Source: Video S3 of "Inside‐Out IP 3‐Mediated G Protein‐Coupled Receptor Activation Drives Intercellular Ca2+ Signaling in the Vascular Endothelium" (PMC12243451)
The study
The authors open rat mesenteric arteries flat to expose the living endothelium, release IP3 by light from a caged form (cIP3) in a chosen patch of cells, image calcium across the field, and use drugs to test which signalling steps matter.

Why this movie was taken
It belongs to the test of Gq/11 G protein signalling. Cells are loaded with the calcium dye Cal520/AM and cIP3. Left panel: control. Right panel: a paired recording after YM254890, a Gq/11 inhibitor (1 µM, 30 min, whole vessel). In the matching figure, gray is basal calcium; elsewhere in the paper, green is cIP3-evoked calcium activity, which is probably its meaning here. The yellow outline is not explained for the movie but probably marks the photolysis site. The methods give 10 Hz imaging with about 30 s of baseline before photolysis; the printed clock runs from 0.0 to 118.0 s. The scale bar is unlabelled (50 µm in the figures).

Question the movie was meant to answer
Where and when does calcium change after local IP3 release, and does this differ between control and Gq/11 inhibitor?

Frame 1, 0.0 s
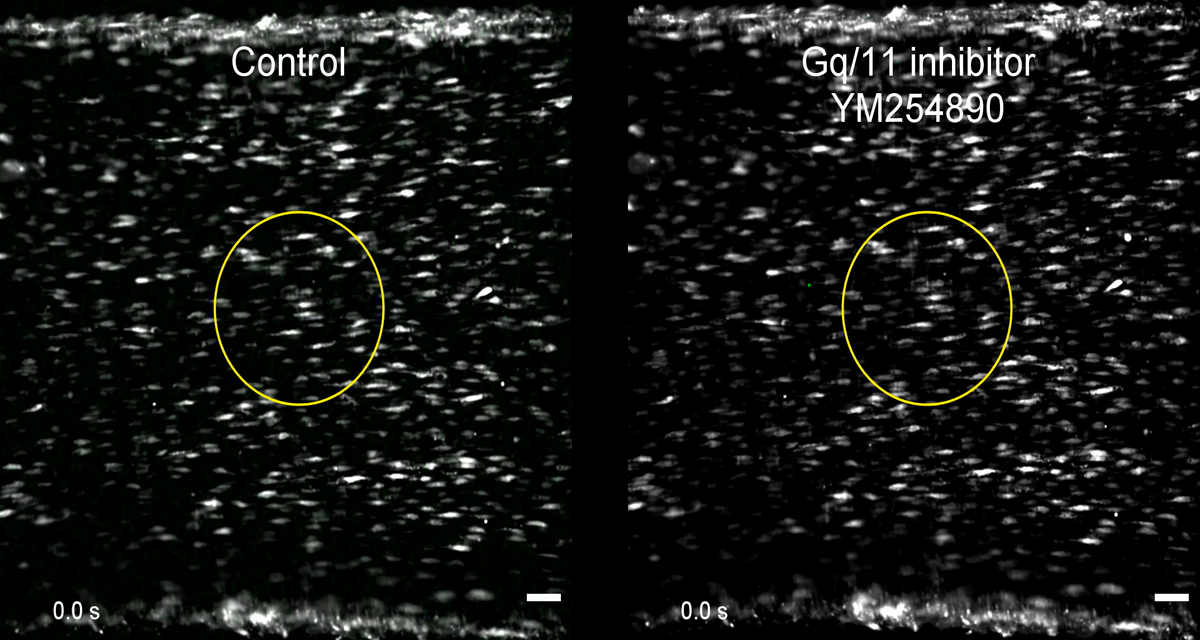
The endothelium here is the single layer of cells lining a mesenteric artery, which senses blood-borne and mechanical signals and uses calcium to drive dilator output such as nitric oxide. In these cells IP3 opens IP3 receptors on the endoplasmic reticulum, releasing stored calcium. Normally, receptors coupled to Gq/11 make that IP3 by activating phospholipase C. Uncaging supplies IP3 directly, so cells at the photolysis site, probably the outlined patch, should not need Gq/11 to start a response. Their neighbours might: calcium could spread by IP3 or calcium passing through gap junctions, or by a released messenger such as ATP acting on Gq/11-coupled receptors. YM254890, which holds Gq/11 in its inactive GDP-bound state, can help separate these routes.

At 0.0 s the endothelium is at rest in both conditions. The cells lie parallel, as endothelium aligned by flow does, and the matching cell pattern shows that the same field is compared before and after the drug. Cal520 brightness varies from cell to cell, reflecting differences in basal calcium, dye loading or both. No cell shows evoked activity inside or outside the outline; the lone activity-coded speck in the inhibitor panel is far smaller than a cell and is probably noise.

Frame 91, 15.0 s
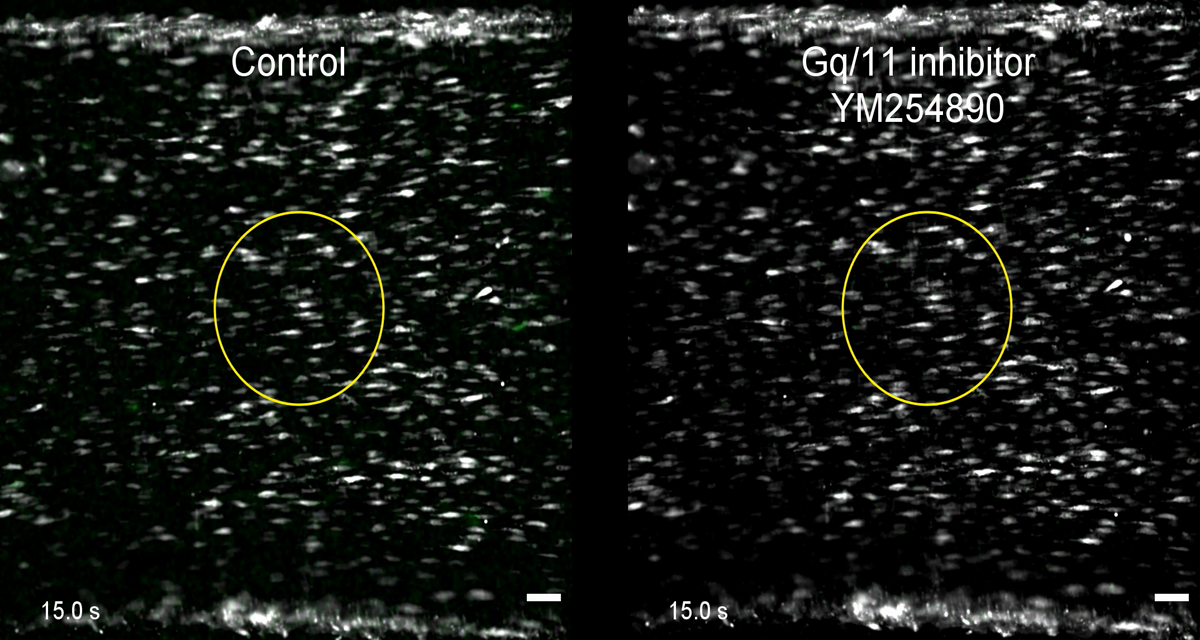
The endothelium is still in its baseline period, with sparse activity in individual cells. In control, weak signals rise and fade in scattered single cells, with different cells active from moment to moment. They neither cluster in the outline nor recruit their neighbours, so nothing yet suggests uncaging or a spreading wave. These are probably spontaneous releases from the endoplasmic reticulum; in rat mesenteric endothelium such basal events depend on IP3 receptors and persist without external calcium, and one site often fires repeatedly (PMC6341391).

Under YM254890 the layer is quieter. One cell lying about 80-90 µm outside the outline, if the bar is 50 µm, is clearly active at 2.7 s, fainter at 5.0 s and silent by about 8 s, and two others far away flicker more weakly, so a few cells can still raise calcium with the inhibitor present. The difference would fit tonic Gq/11 signalling supplying some resting IP3, but the events are few, and control's hazier activity background means weak signals may not be displayed equally.

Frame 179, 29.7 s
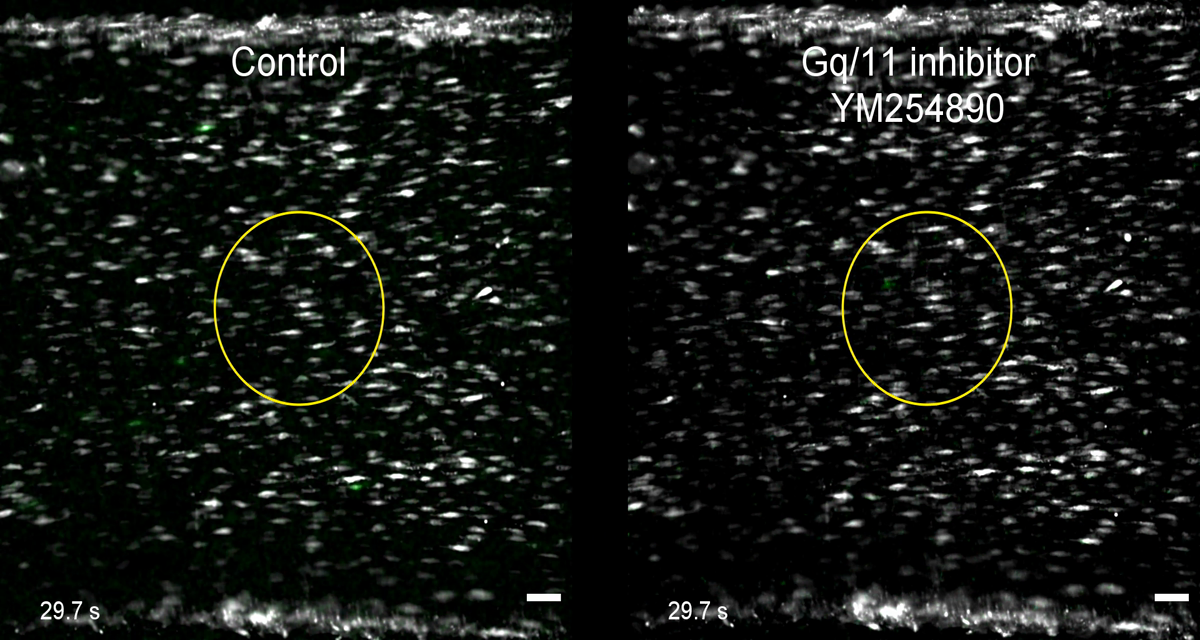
The endothelium is still at rest, with single cells firing independently, so nothing yet looks like IP3 uncaging. In control, one cell near the centre of the outline is active at 24.7 s and quiet by 27.3 s, and a cell just outside its edge is bright at 27.3 s and fading at 29.7 s. Others fire far away. Each event lasts a few seconds at most and no wave follows, even though endothelial cells are generally coupled by gap junctions. A lone cell's release is probably too small, or too quickly cleared, to bring neighbours to threshold.

Under YM254890 activity remains rarer, but one cell inside the outline lights up at 27.3 s and is fading by 29.7 s. Light-released IP3 should engage many cells in the patch together, so this is more likely spontaneous. It suggests that calcium can still rise without Gq/11, perhaps through residual IP3 made by another route, though calcium entry is also possible.

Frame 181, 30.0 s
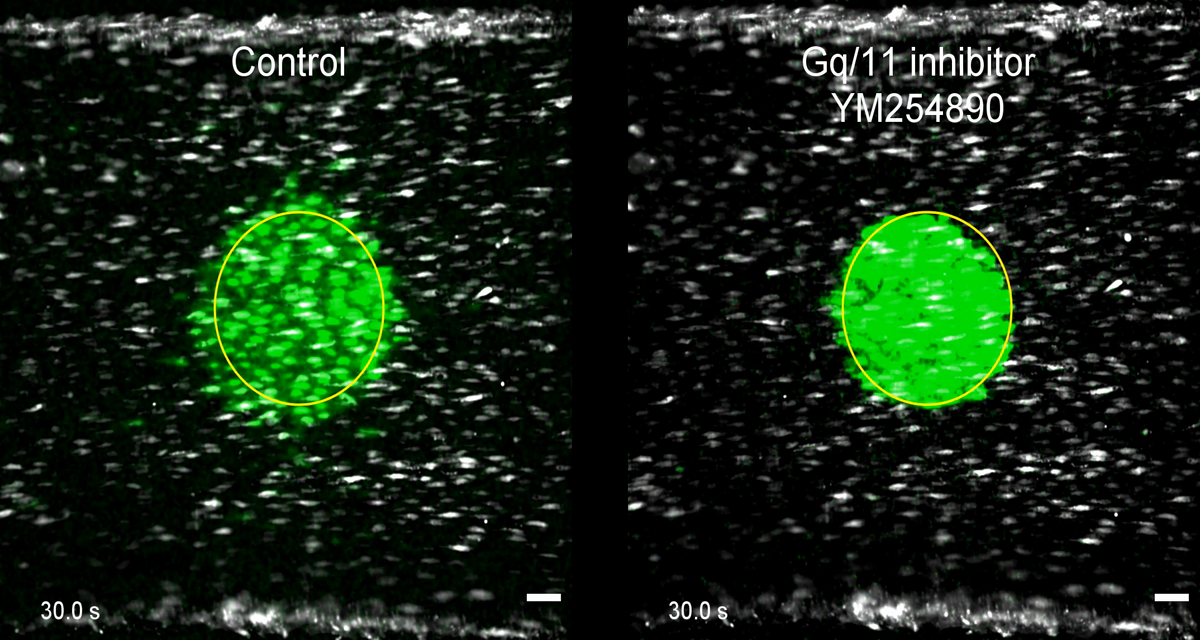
Uncaged IP3 has now opened IP3 receptors across the target patch, and its cells raise calcium almost in unison within 0.3 s of a quiet frame. This supports reading the outline as the photolysis site and the earlier single-cell events as spontaneous. The patch also responds under YM254890, as expected if IP3 acts downstream of Gq/11: the receptors and their calcium stores still work without it.

In control, individual cells stand out at differing strengths, and activity already extends a cell or two past the outline, with a few scattered responders further out. The inhibitor response stays closer to the outline, spilling over slightly on one side. Control's fringe could be early spread to neighbours or IP3 released by stray light, so it is too soon to credit Gq/11.

The inhibitor patch fills even the gaps between cells, suggesting display saturation or flash light, so it does not show a larger calcium rise.

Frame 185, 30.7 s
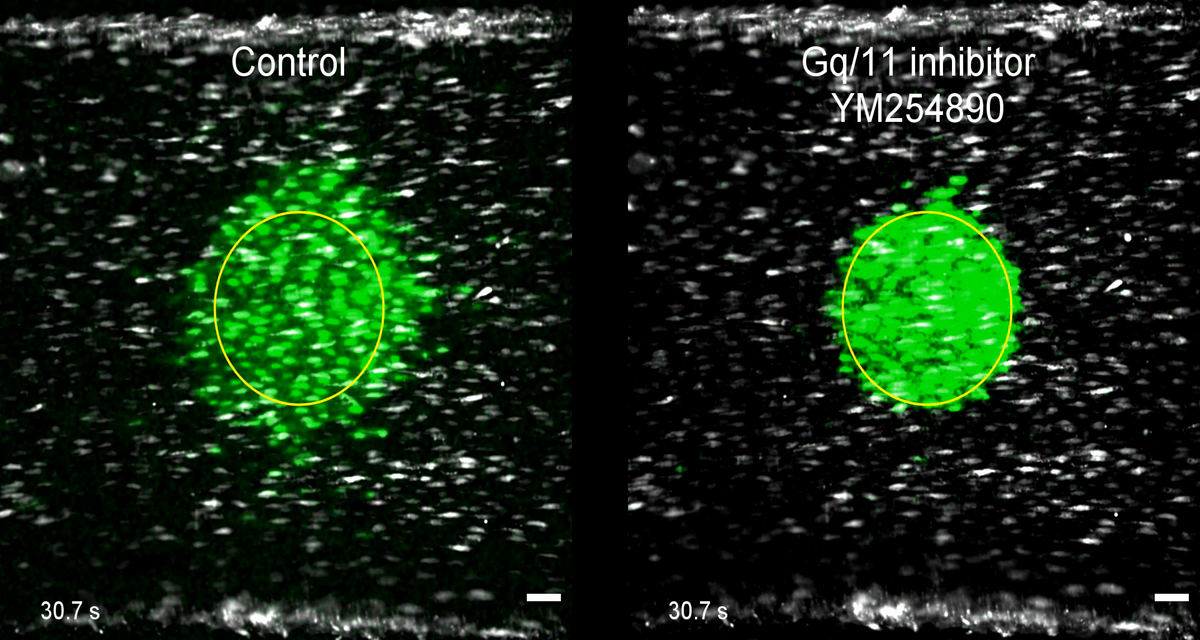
The control endothelium is now passing the calcium signal beyond the photolysed patch. Over 0.7 s, successive neighbours activate on all sides, filling an uneven fringe several cells deep, while the target cells stay active. This stepwise recruitment favours cell-to-cell spread over simultaneous release by stray light, although dim uncaging could also produce later responses because low IP3 takes longer to trigger release. A few responders lie ahead of the main edge, separated from it by quiet cells, which could mean a diffusing extracellular messenger or simply more sensitive cells.

Under YM254890 the patch stays active but advances little: its margin fills in by about a cell, and a small cluster joins beyond one edge. Gq/11 therefore seems to support the wider spread, probably through receptors that make new IP3 in neighbours. The remaining short-range recruitment could reflect gap-junction transfer or incomplete block. The inhibitor panel's flatter, more saturated display may hide weak responders, so the fringe comparison remains provisional.

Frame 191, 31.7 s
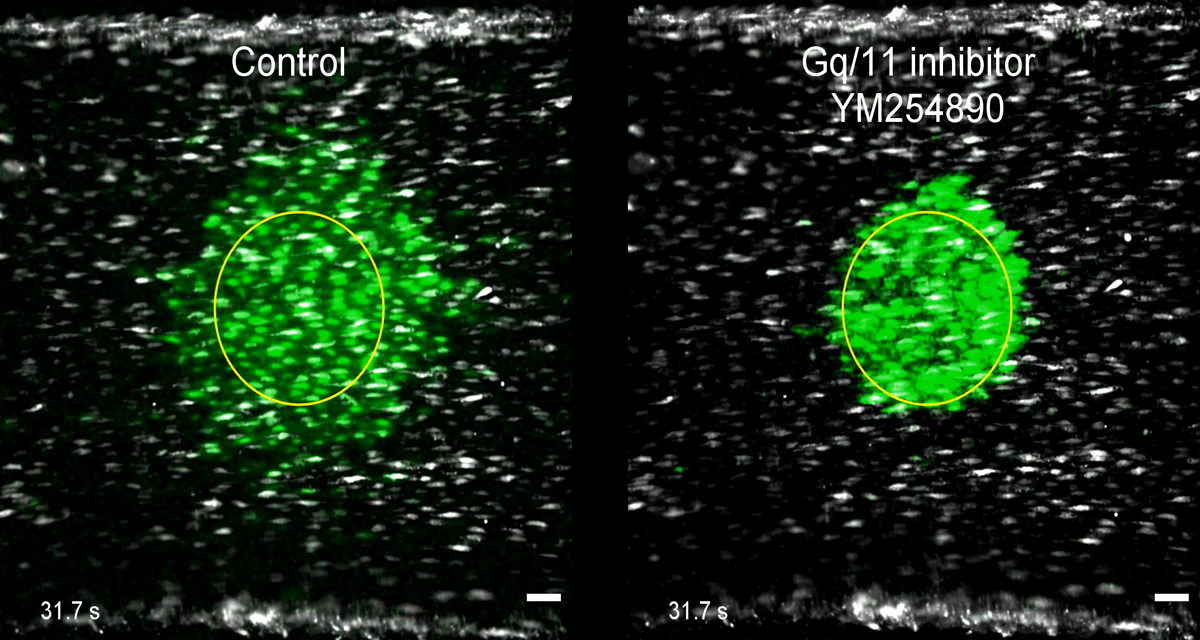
The control endothelium keeps relaying the signal outward: over this second, cells another one to three rows out activate on nearly every side, while the photolysed cells stay active. If the bar is 50 µm, the front moves at roughly 25-30 µm/s, already slower than about 45 µm/s in the first 0.7 s. The leading cells are dimmer and interspersed with silent ones, as expected if a messenger is diluting with distance and only the more sensitive cells reach threshold. ATP acting on Gq/11-coupled receptors would fit, but the movie does not identify the messenger.

Under YM254890 the activated area gains only about a cell at parts of its margin, and the small outlying cluster joins the patch. Inside, dark gaps open and some cells fade, mostly on one side, so calcium is probably being cleared there by SERCA and plasma-membrane pumps faster than it is released. The response can therefore start without Gq/11 but has spread little so far, although display differences may still hide weak distant responders.

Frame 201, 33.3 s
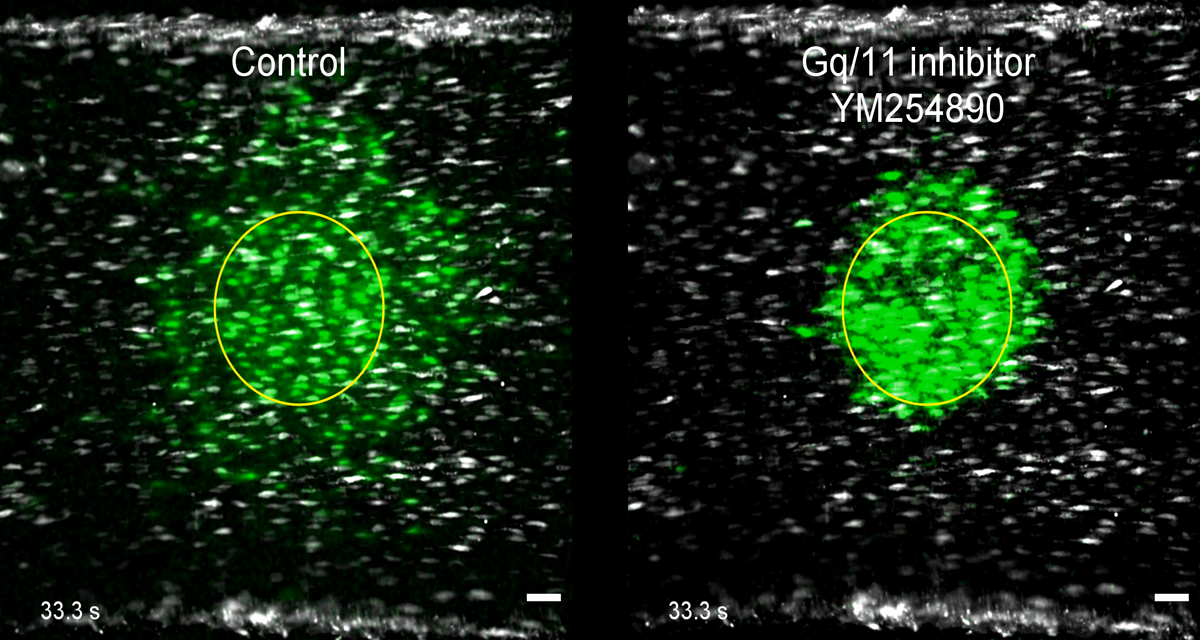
The control endothelium's response is turning from a spreading sheet into a travelling wave. As cells further out activate, up to roughly 50 µm beyond the earlier edge on the farthest side if the bar is 50 µm, many neighbours recruited earlier fade, leaving a dimmer, patchy zone between the front and the photolysed cells, which stay active although their signal has already fallen by about a fifth. The front has slowed to about 15 µm/s. Relayed cells thus seem to get a brief stimulus, and target cells a larger IP3 load. A short messenger pulse, such as ATP degraded by ectonucleotidases, would fit, but so would IP3-receptor inactivation and calcium pumping in each cell. The farthest responders are weak and sparse, so the signal is probably nearing threshold.

Under YM254890 cells up to about 60 µm beyond the outline are now active, a slow advance of a cell or so at a time, and no wave detaches from the patch. The gaps inside deepen to about 32.3-33 s and then begin to close. One isolated cell 80-90 µm outside brightens; it is the cell that fired alone in the baseline, so it is probably an excitable cell rather than one reached by a relay, but it shows that distant responses can be displayed. This strengthens the case that Gq/11 sustains the long-range relay.

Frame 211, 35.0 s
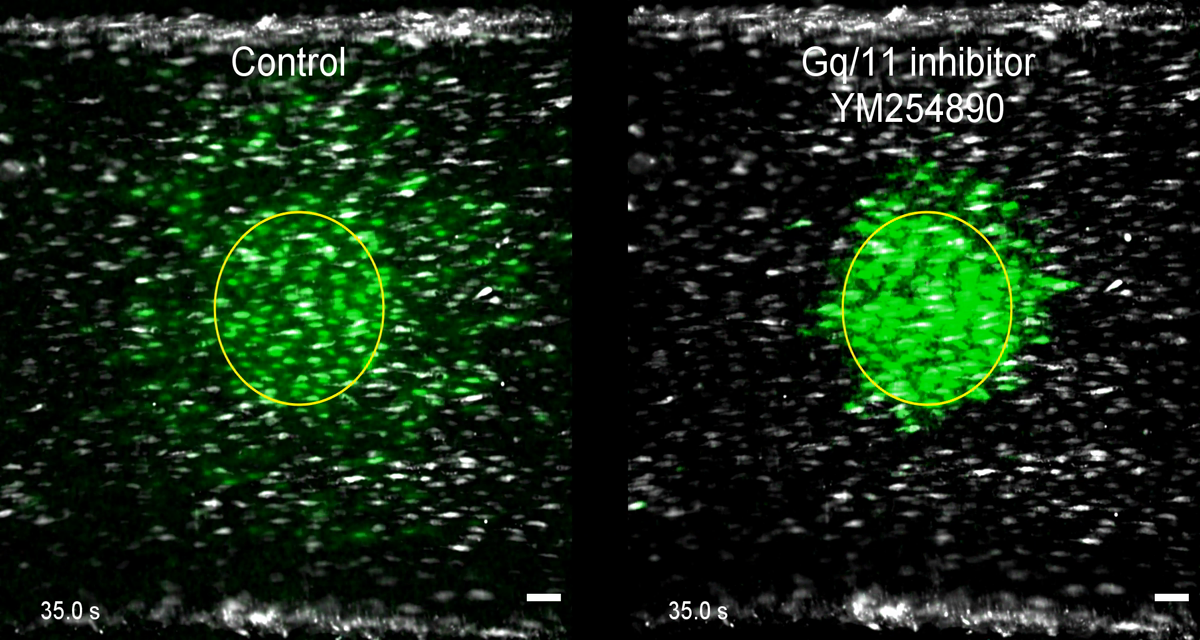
In control, the endothelium's calcium wave keeps moving outward while weakening. Scattered dim cells further from the target are now active, and more of the cells relayed earlier have gone quiet, leaving a clearer zone around the photolysed patch, whose cells remain active but keep dimming, by more than a quarter since the onset. The leading edge has become too broken to time well, as expected if the messenger is nearing threshold.

Under YM254890, the cells inside the patch that had faded become active again, rising steadily from about 33 s to 35 s and closing most of the gaps, so the earlier dip was temporary. Probably enough uncaged IP3 remains for a second release once IP3 receptors recover and SERCA refills the stores, so this rebound does not seem to need Gq/11. Nearest the outline, fringe cells are already dimming, but beyond them more cells are still joining, mostly 50-80 µm out, so a slow, short-range spread persists with the inhibitor. Gap-junction transfer or incomplete block could carry it. One distant cell also lights up, but no wave leads to it, so it is probably spontaneous.

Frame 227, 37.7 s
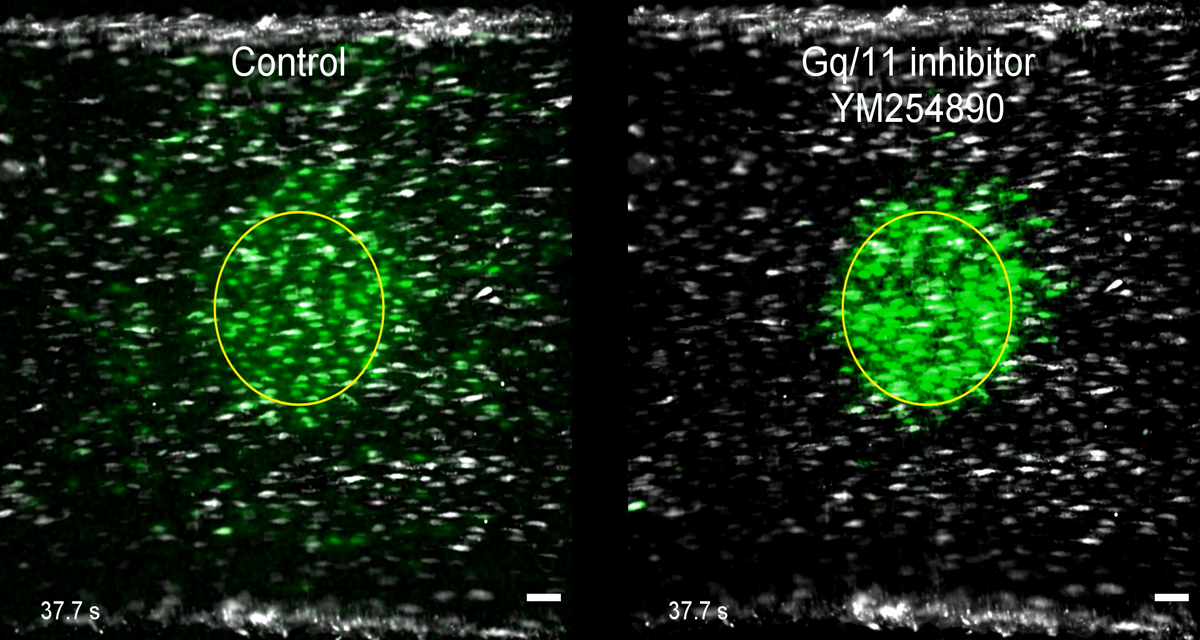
The control endothelium's first relay is running down while a second, weaker response begins next to the patch. Much of the outer field has dimmed, leaving sparse, weak responders at the periphery. The photolysed cells are still active but have lost over a third of their initial signal. Yet from about 36 s cells within roughly 40 µm of the patch brighten again; most had fired in the first wave and faded. A second firing some 6-7 s after the first would fit recovery of IP3 receptors and refilled stores acting on persisting IP3, or renewed messenger release; the movie cannot separate these.

Under YM254890 the response is contracting. Fringe cells dim on several sides, the elongated marginal cell fades, and gaps reopen inside the patch, mainly on the side that dipped before. Calcium removal is probably overtaking release as IP3 falls, starting where the dose was lowest, though another temporary dip is possible. The distant cell seen at 35.0 s brightens further without recruiting neighbours, so a strong single-cell rise is still possible with Gq/11 inhibited, while spread remains short-range.

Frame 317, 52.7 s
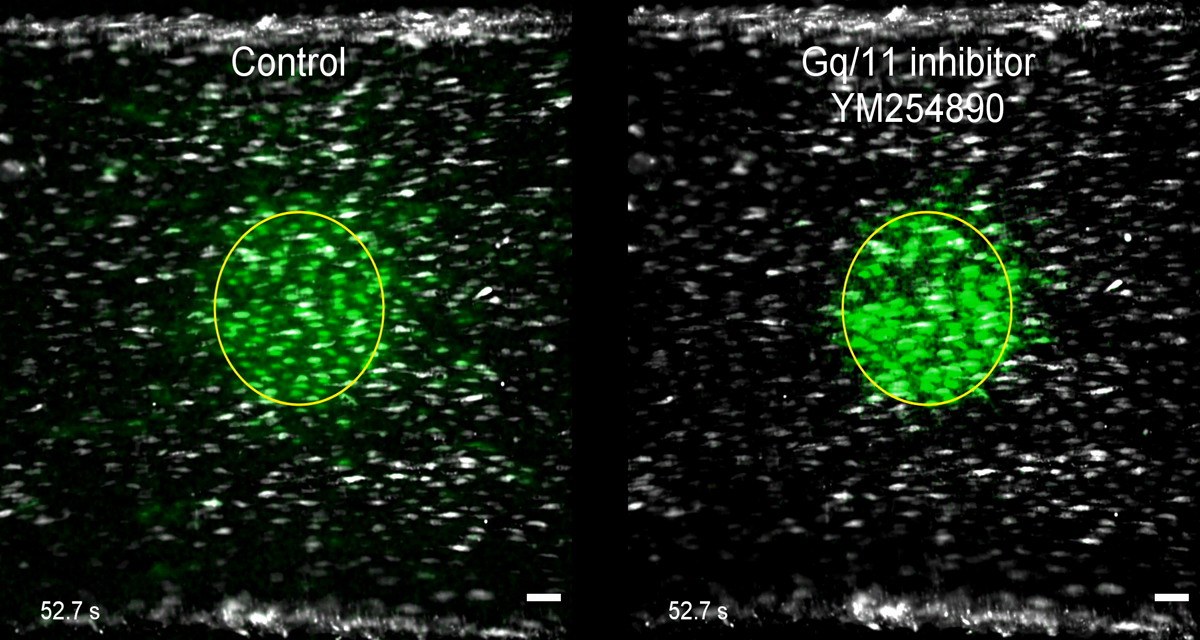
The control endothelium fires a second, weaker outward wave before the response settles around the patch. Activity peaks about 30 µm outside the outline near 38 s, 60 µm near 41 s and 90-110 µm near 43 s, on all sides, at roughly 15 µm/s if the bar is 50 µm. Nearly all these cells had fired in the first wave 7-10 s earlier, and far fewer respond with distance. Each cell may be releasing again once its IP3 receptors recover, so the pattern could be repeat firing timed by the first wave rather than newly sent messenger. Border cells brighten faintly once more near 50 s, and scattered distant cells keep firing. Meanwhile the photolysed cells dim to about 60% of their onset signal at 41-46 s, then climb again, so the second wave leaves while the target's calcium is falling.

Under YM254890, the signal retreats almost to the outline, although a few cells just beyond it flare and fade individually, with no comparable second wave. The patch dims to about 46 s, then starts to recover. Gaps on the side that dipped partly fill near 42 s and weakly near 50 s, some 7-8 s apart, so these cells seem to oscillate without needing Gq/11. Residual IP3 or store-operated calcium entry could keep the patch active. The distant bright cell has gone quiet without recruiting neighbours.

